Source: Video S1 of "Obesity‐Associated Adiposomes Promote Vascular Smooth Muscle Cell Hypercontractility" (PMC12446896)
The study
The authors ask how obesity, and extracellular vesicles released by fat tissue ("adiposomes"), affect small arteries and their smooth muscle cells. They use human and mouse vessels, freshly isolated human cells and cultured cells.

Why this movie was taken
It is the lean-donor recording in a comparison of native vascular smooth muscle cells (VSMCs) from lean and obese people. The cells were enzymatically freed from arterioles in visceral fat, plated on glass and used the same day; no adiposomes are said to be added. They are loaded with Fluo-4 AM, a dye that brightens when intracellular calcium rises. According to the figure legend, baseline is recorded for 15 s, then acetylcholine (ACh, 5 µM) is applied in calcium-containing solution; the addition is not marked in the frames shown. Confocal, 40× water objective, 2 frames per second. Left: grayscale fluorescence, labelled "vSMC-Lean". Right: the same field in pseudocolour; no colour key is given. The printed clock runs from 00:01 to 01:40 (min:s). No scale bar is visible.

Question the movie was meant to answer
Does the calcium signal in lean-donor VSMCs change during the recording with ACh, and if so when, where and how much?

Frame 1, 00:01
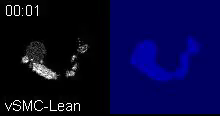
These are smooth muscle cells freed from the wall of human visceral-fat arterioles, where their contraction sets vessel diameter. In such cells, cytosolic calcium is normally kept low by pumps in the plasma membrane and sarcoplasmic reticulum. It rises when channels admit calcium from outside or when IP3 and ryanodine receptors release it from the store, and calcium-calmodulin then activates myosin light-chain kinase. In an intact artery, ACh mostly relaxes muscle indirectly, through endothelial nitric oxide and hyperpolarization. With the endothelium removed, the recording tests what ACh does to the muscle itself, probably through muscarinic receptors: Gq-coupled ones would release stored calcium and promote entry.

At 00:01, within the stated baseline, the cells appear to be at rest: the pseudocolour signal is low and nearly even along the whole curved profile, with no local hot spot or wave. The grayscale view shows an elongated, brighter body, a dimmer rounded one beside it and a chain of small bright patches along the other arm. These could be several cells or parts of one curved cell. Because Fluo-4 brightness also depends on dye loading, thickness and focus, those differences need not mean unequal calcium; change over time will be the useful measure.

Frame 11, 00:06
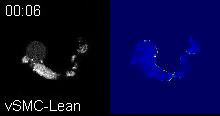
The smooth muscle cells still appear to be at rest, as expected before ACh at 15 s: no calcium rise spreads through their interiors between 00:01 and 00:06. The pseudocolour inside the profile stays low, only becoming patchier, and the grayscale bodies keep their shape and show no clear brightening.

What changes is confined to the margins. Small high spots appear by 00:02 where the elongated body meets the chain of patches, then line the concave border. Some persist for seconds, while one on the rounded body's outer edge comes and goes. Spontaneous calcium entry or store release beneath the membrane could do this, but sparks in other smooth muscle usually last well under a second. With no matching grayscale flashes, slight movement or a ratio to dim edge pixels is more likely.

One correction: the evenness at 00:01 may reflect normalization to baseline, so it is weak evidence for uniformly low calcium.

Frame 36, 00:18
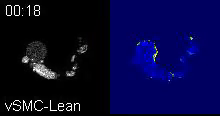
Three seconds after the nominal ACh addition, the smooth muscle cells show no general calcium rise. The interiors of the elongated body and the chain of patches stay low in pseudocolour, and grayscale brightness inside both large bodies remains within about 6% of baseline. ACh may not have fully reached them, or the response may still be developing, so this does not yet show insensitivity.

The signal instead builds at the rim of the rounded body. A spot on its outer edge is present by 00:10 and recurs. Another strengthens on its inner edge by 00:12, then extends into a nearly continuous strip between 00:16 and 00:18. The build-up began before ACh was due, so ACh cannot explain its start, though it could have contributed to the later spread.

Calcium entry under the membrane is possible, but a ratio display is unstable where baseline fluorescence is almost zero, so a tiny shift can light edge pixels. The rounded body keeps its width to within about 3%, so swelling is not established; noise or slight drift toward that side more simply explains the strip.

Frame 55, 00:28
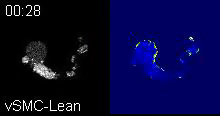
The smooth muscle cells stay near resting calcium until about 00:27, then begin to brighten together, some 12 s after ACh was due. Grayscale brightness inside the rounded body holds within a few per cent of baseline, then climbs by about a tenth by 00:28. The elongated body and the small bright body beside it turn upward at the same time from slightly below baseline, while the pseudocolour interiors remain low.

This is probably the onset of a cytosolic calcium rise. In other smooth muscle, IP3-driven store release spreads within seconds of agonist arrival, so the delay could reflect slow ACh delivery. A shared focus or illumination change could also lift several bodies at once, and so small a rise cannot yet exclude it.

The margins behave separately. The rounded body's inner strip weakens around 00:21 and recovers by 00:25, and spots on the chain's far patch appear, fade and return by 00:28. Nothing travels inward from them. By now the bodies have drifted by about 1% of the rounded body's diameter toward its inner edge, without clear widening, which favours drift over swelling for this rim signal.

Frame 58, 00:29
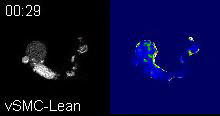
The smooth muscle cells now undergo a rapid, general brightening, about 14 s after ACh was due. Within about 1.5 s the rounded body's interior goes from a tenth to about a third above baseline in grayscale: its inner half gains close to 40%, its outer half more than 25%. The elongated body rises to about 13% above baseline, and the chain starts to follow.

In pseudocolour, patches appear beside the rounded body's inner edge and near its top, then enlarge and multiply. They mark where the rise is largest; the outer half rises too but seldom reaches the next display step.

This is probably a cell-wide cytosolic calcium rise. Gq-coupled muscarinic receptors opening IP3-gated stores, calcium entry, or both could drive it; the frames cannot separate these, and no wavefront crosses the body. The timing fits ACh reaching all the cells through the bath. A shared focus or illumination step remains possible, but the bodies do not shift sideways during the rise.

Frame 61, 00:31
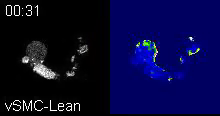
The smooth muscle cells reach a plateau by about 00:30, roughly 3 s after the brightening began. The rounded body holds about 35% above baseline throughout its interior: its inner half eases from about 44% to 32% while its outer half still climbs from 30% to 36%. The two halves thus become nearly equal, as expected if calcium is spreading or being released throughout the cell. The elongated body eases from about 14% to 9% above baseline, while the small bright body beside it and the chain's far patch continue to rise.

The pseudocolour gives a narrower picture. Patches beside the rounded body's lower inner edge weaken by about 00:30 and are gone by 00:31, while those near its top merge and strengthen. Because the grayscale rise is maintained, this is local rearrangement on a raised level, not retreat of the signal to one region.

Release or entry is probably now balanced by pumps and buffers. No front links the patches. The chain's middle and far patches also strengthen, though their edges could still reflect slight drift or refocusing.

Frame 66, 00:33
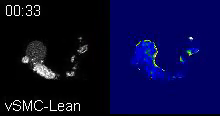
The rounded smooth muscle body keeps its overall signal raised even as its last strong pseudocolour patch fades. The patch near its top holds until about 00:32, then shrinks and is nearly gone by 00:33, yet grayscale brightness in both halves stays about a third above baseline. Calcium has therefore probably not returned to rest: the patch marked a local excess on a sustained plateau, with release or entry and clearance nearly in balance. A lifetime of seconds is far too long for a single spark, whose half-decay is about 20 ms in another small artery (PMC3170618).

The elongated body also stays about 10% above baseline, and the small bright body beside it is still rising. The chain's far patch eases from its early peak, loses its outer-rim signal and keeps a spot inside, while the middle patch strengthens slightly.

The inner-edge strip persists and extends toward the elongated body. Its different timing suggests a separate cause, and its thin contour still fits drift or refocusing best. Some 18 s after ACh was due, the response looks sustained rather than finished.

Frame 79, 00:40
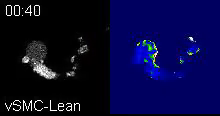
The rounded smooth muscle body strengthens its raised signal again in the inner half, some 25 s after ACh was due. Brightness there had eased to between a quarter and a third above baseline near 00:37 and reaches about 50% by 00:40; the outer half also stays raised, at about 37%. This is a modulation of an existing plateau rather than a new departure from rest.

In pseudocolour, the lower inner edge thickens inward at 00:34–00:35 and recedes by 00:37. Patches near the top then return and grow, and by 00:40 both regions hold larger patches, close to those seen at 00:29. If this is calcium, neighbouring sites may reload their sarcoplasmic reticulum and release again, perhaps through IP3 receptors kept sensitive by ACh, or be fed by nearby membrane entry. Two strengthenings do not establish an oscillation, and no wave links the sites.

The elongated body holds about 7–15% above baseline without patches of its own, so its weaker rise is largely hidden in the pseudocolour. The chain's middle patch weakens. The persistent one-sided rim still fits drift or refocusing.

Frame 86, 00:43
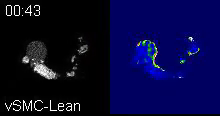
The rounded smooth muscle body keeps its inner half strongly raised and only begins to ease by 00:43, about 28 s after ACh was due. Brightness there peaks at nearly 60% above baseline around 00:42 and falls to about 40%; the outer half stays close to 30%. The top patch gives way to one deeper in the upper inner half, which reaches the inner edge, while the lower patch dwindles by 00:42. If this is calcium, release or entry is probably shifting between neighbouring sites while clearance holds the body near its plateau.

The rim becomes more continuous over the rounded body's top, and from 00:41 a thin line extends along the concave edge of the elongated body. Both bodies shift slightly toward these edges during these seconds, by about 1% of the rounded body's diameter, so drift explains the line better than a calcium wave, which should also fill the cytoplasm.

The elongated body stays about 9% above baseline. Neither body visibly shortens, so there is no sign of a contractile response. The chain's middle patch strengthens around 00:42, then eases.

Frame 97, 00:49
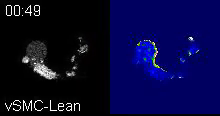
The rounded smooth muscle body keeps waxing and waning in its inner half on top of a sustained rise. Its top patch regrows at 00:44–00:45 while the patches below fade. By 00:47 the top has weakened and patches along the inner edge have returned, and by 00:49 nearly all are gone except a small spot deeper in the lower part. Even in this trough the body is still about 25% brighter than at baseline, so the loss of patches exaggerates a modest dip.

If this is calcium, neighbouring release sites are probably active in turn, with pumps limiting each local excess. The top-then-below order could be local spread, but no front joins the regions, and the variable timing argues against a regular reload-and-release cycle. Weak grayscale signal and noise around a display threshold probably add to the flicker.

The rim stays strong while the interior falls, so it still fits drift or refocusing better. The chain's middle and far patches weaken. The elongated body remains about 8% above baseline, and neither large body visibly shortens. Some 34 s after ACh was due, a moderate, sustained rise fits better than a series of separate events.

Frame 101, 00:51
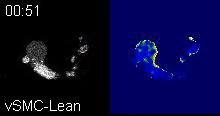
The rounded smooth muscle body recovers from its dip about 36 s after ACh was due, and both halves take part. Brightness climbs from about 25% to 35% above baseline in the inner and outer halves alike. The deep lower spot never goes out. A second spot in the upper inner half strengthens around 00:50, then patches appear near the top and a formerly faint patch in the outer half intensifies by 00:51. The patches stay separate, with no front between them.

The matching rise of the two halves favours a small cell-wide increase crossing a display threshold only in places over independent activity at a few sites. If this is calcium, release or entry has slightly outpaced clearance again while the underlying plateau continues.

The rim now also follows the outer upper shoulder, which simple sideways drift explains less well, so slight refocusing regains weight; the body is not measurably wider. The elongated body stays about 9% above baseline, with no patches, and neither body visibly shortens.

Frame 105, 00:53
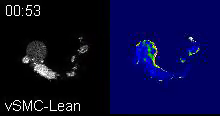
The rounded smooth muscle body strengthens its inner half, where patches form a nearly continuous band. Brightness there rises to about 50% above baseline by 00:53, while the outer half stays near 30%. The upper patch extends downward within about half a second, and by 00:52–00:53 the band reaches the inner edge, leaving a low island between band and rim. If this is calcium, release at one site may be recruiting its neighbours, through calcium-sensitized IP3 or ryanodine receptors. Alternatively, a modest regional rise may simply have lifted the gap above the display threshold. The outer-half patch fades and the deep lower spot shrinks, so the extra rise is regional even though the whole body remains above baseline.

The elongated body stays about 7% above baseline with a low pseudocolour interior, and gains a spot on its convex edge, opposite the earlier rim line. Uniform sideways drift explains that poorly; slight refocusing fits better. The chain's far patch also strengthens at its rim. About 38 s after ACh was due, neither large body visibly shortens.

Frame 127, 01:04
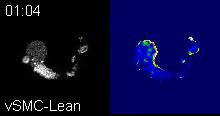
The rounded smooth muscle body reaches its strongest signal of the recording so far, then eases back to its plateau. The joined band breaks up by 00:55, leaving mainly a top patch and the deep lower spot, then returns by 00:56 and is broad at 00:57–00:58. Around 00:57 the inner half is briefly about 60% above baseline and the whole interior about 50%. From 01:00 the patches retreat toward the top, and by 01:04 the top patch and scattered inner spots remain, with the body still a third above baseline.

If this is calcium, store release or sustained entry is re-engaging the same inner territory while pumps and buffers limit the excess. At 00:55 the outer half is briefly the brighter one, so the inner bias is a tendency rather than a fixed boundary. No travelling front is visible.

The rim stays strong as the interior falls, which still fits drift or refocusing. The convex-edge spot seen at 00:53 is gone by 00:55. The elongated body drifts down only slightly, to about 6% above baseline, and neither large body visibly shortens. About 49 s after ACh was due, the rise is moderate but sustained.

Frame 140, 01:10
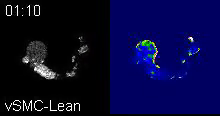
The rounded smooth muscle body holds its raised level, about 55 s after ACh was due, and its patches broaden again at the top and along the inner half. Brightness stays close to 40% above baseline in the inner half and 30% in the outer half, although the patches change considerably. The top patch shrinks by 01:07 but never goes out, then regrows from 01:08 and is broad by 01:10, while patches beside the inner edge return from 01:09. If this is calcium, release or entry is probably nearly balanced by pumps across the cell, with a small local excess near the top. No front links the regions.

The elongated body behaves differently: its interior slides to within about 3% of baseline, apart from a small persistent spot, slightly stronger by 01:09. Faster clearance, a briefer response or bleaching could explain this decline.

The line on its concave edge lengthens to 01:08, then largely vanishes by 01:09. With no matching sideways jump of the bodies, refocusing or video compression is a likelier cause than biology. Neither large body visibly shortens.

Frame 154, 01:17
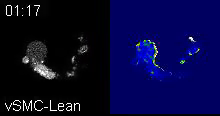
The rounded smooth muscle body loses its pseudocolour patches but keeps most of its rise, about 62 s after ACh was due. The top patch contracts by 01:13, lingers through 01:16 with scattered spots along the inner half, and is reduced to faint specks by 01:17. Grayscale brightness in both halves is nevertheless still about 30% above baseline. If this is calcium, clearance has slightly outpaced release or entry, lowering the plateau a little rather than ending it.

The elongated body has now lost its rise and sits just below baseline, keeping only its small spot. The two large bodies therefore differ: one rise is sustained, the other transient. Dye loss or bleaching may contribute, especially as the chain's lower end has dimmed by about 40%, too much to read simply as falling calcium.

The line along the elongated body's concave edge returns from 01:13 and lengthens, still best explained by small position or focus shifts. The chain's middle patch fades by 01:14, then recovers and enlarges by 01:17, but such a small patch is sensitive to refocusing. Neither large body visibly shortens.

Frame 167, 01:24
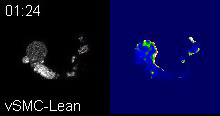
The rounded smooth muscle body strengthens above its plateau again, about 69 s after ACh was due. The top patch returns by 01:18, patches in the upper inner half join by 01:19–01:21, and deeper spots strengthen around 01:22. These then shrink while the top patch broadens by 01:23–01:24. The inner half peaks at about 55% above baseline near 01:21 and then falls to about 38%, level with the outer half, so the renewed excess is regional and brief while the whole-cell rise continues. If this is calcium, the upper inner region probably has more release or entry, with clearance limiting spread; no front links the patches.

The line on the elongated body's concave edge persists as the interior strengthens, so a single shared focus shift does not explain both.

The elongated body stays slightly below baseline apart from its small spot, slightly stronger by 01:24, and the chain's middle patch fades by 01:19, then partly recovers. Neither large body visibly shortens. The rounded body's continued rise beside neighbours at or below baseline makes a lasting change in illumination an unlikely cause.

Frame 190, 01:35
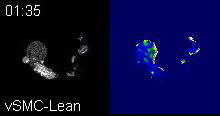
The rounded smooth muscle body goes through another strengthening, dip and recovery about 80 s after ACh was due, while its interior never returns to baseline. Patches beside the inner edge enlarge by 01:26, when the inner half is about 50% above baseline. By 01:30 little remains but a small top patch and faint spots, yet both halves are still about 30% above it. The top then regrows, broadening and joining the upper inner half by 01:33. By 01:35 it has shrunk while a band along the inner edge has strengthened, and the two halves are again almost equal, near 40%.

If this is calcium, release or entry probably shifts among neighbouring sites while pumps limit each local excess. The top-then-inner order could be local spread, but 01:26 already showed both together and no front is visible. Nor is the top consistently the strongest site.

The elongated body stays about 5% below baseline, and the line on its concave edge vanishes at 01:28 and returns by 01:30, which fits small focus or position shifts. The chain's middle patch strengthens by 01:31 and largely persists. Neither large body visibly shortens.

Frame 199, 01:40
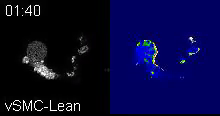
The rounded smooth muscle body is still well above baseline as the recording nears its end, about 85 s after ACh was due. Its inner half holds about 40% and its outer half just over 30% above baseline, while patches flicker within the top and inner half. The band along the inner edge thins from 01:37, and the top patch broadens by 01:38 and lasts to 01:40. An outer-half spot near 01:38 is gone by 01:40. If this is calcium, active sites are probably still shifting while release or entry and clearance remain nearly balanced.

The chain's middle patch dims by 01:37 and recovers by 01:39, while the rim joins the line on the elongated body's concave edge, which again fits slight drift or refocusing.

Over the recording, the rounded body shows a moderate, cell-wide, sustained rise starting near 00:27, about 12 s after ACh was due. The elongated body rises by only about 10–15%, is back at baseline by about 01:17 and ends some 6% below it. Neither shortens visibly. The timing fits ACh, but with no marked addition or vehicle control the link remains unproven.

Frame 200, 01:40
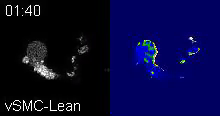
The rounded smooth muscle body ends the recording with its inner-half signal strengthening on an undiminished plateau. Within the last frame step, about half a second, the top patch extends down through the upper inner half to meet the inner edge, and the spots below it enlarge slightly. The inner half goes from about 42% to 50% above baseline while the outer half slips to about 26%, so the body as a whole barely changes.

If this is calcium, release at the top may have recruited neighbouring sites through calcium-sensitized IP3 or ryanodine receptors. However, the gap fills in one step, much as at 00:53, so a small regional rise crossing the display threshold fits equally well, and noise or compression could contribute. With no later frame, its persistence cannot be judged.

The rim, the elongated body's spot and the chain's patches barely change, and neither large body shortens. The conclusion holds: a moderate, cell-wide and sustained rise in the rounded body, with regional flicker on top and its link to ACh unproven.

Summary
Arteriolar smooth muscle keeps cytosolic calcium low with pumps. Release from the sarcoplasmic reticulum or entry across the membrane raises it and drives contraction. With endothelium removed, ACh probably acts on the muscle's own muscarinic receptors.

Interior brightness is steady until about 00:27. Edge spots appear by 00:02, before ACh was due at 15 s; ratio noise at dim edges and slow drift, reaching about 3% of the rounded body's diameter, probably explain much of the rim.

From 00:27 to 00:30 all the bodies brighten almost together. The rounded body rises by about a third in both halves and stays there to 01:40. The elongated body rises by about 14%, returns to baseline by about 01:17 and ends about 6% below it. On the rounded body's plateau, pseudocolour patches wax and wane, mainly in the top and inner half, strongest near 00:57 and thinnest near 00:49, 01:17 and 01:30; even then the body is 25–30% above baseline. If this is calcium, release or entry is probably balanced by pumps. No wave crosses the body and neither large body visibly shortens.

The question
Yes, the signal changes, moderately. When: it starts near 00:27, about 12 s after ACh was due, and levels off by 00:30. Where: throughout the rounded body, somewhat more in its inner half, and more weakly in the elongated body, the small bright body beside it and the chain. How much: about 35–40% in the rounded body, with brief inner-half peaks near 60%, sustained; about 10–15% in the elongated body, transient. Background subtraction could inflate the percentage in the dimmer body, and part of the elongated body is saturated, which could hide some of its rise. In the companion obese-donor recording the cell brightens to a little over twice baseline, from about 00:41, so the lean change is clearly smaller in these two recordings. The timing fits ACh, but addition is unmarked and there is no vehicle control. A focus or illumination step shared by all bodies could contribute to the onset. One field cannot represent lean donors.

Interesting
First, separate bodies brighten within about a second of each other. Bath-delivered ACh would do this, and so could a shared optical step. The lack of a sideways jump and the bodies' later divergence favour a biological response; confidence is moderate. Test with a calcium-insensitive reference dye, a vehicle addition, atropine and a marked delivery time.

Second, the rounded body's rise is sustained while the elongated body's fades. Sustained entry in one cell, faster clearance in the other, isolation damage, bleaching or saturation could explain this. The difference is clear, its cause uncertain. Test with calcium-free solution, store depletion, viability dye and smooth-muscle markers.

Third, patches favour the rounded body's inner half, although the outer half rises nearly as much. Inner brightness does fluctuate more than at baseline, so some local activity is possible, but a display threshold, and video compression that hides patches in the lower outer part, exaggerate the contrast. Confidence in true clustered release is low. Test with raw regional traces.

The chain's lower end loses nearly half its brightness by 01:40. Dye loss, bleaching or movement out of focus is likelier than a true calcium fall; ratiometric imaging would tell.

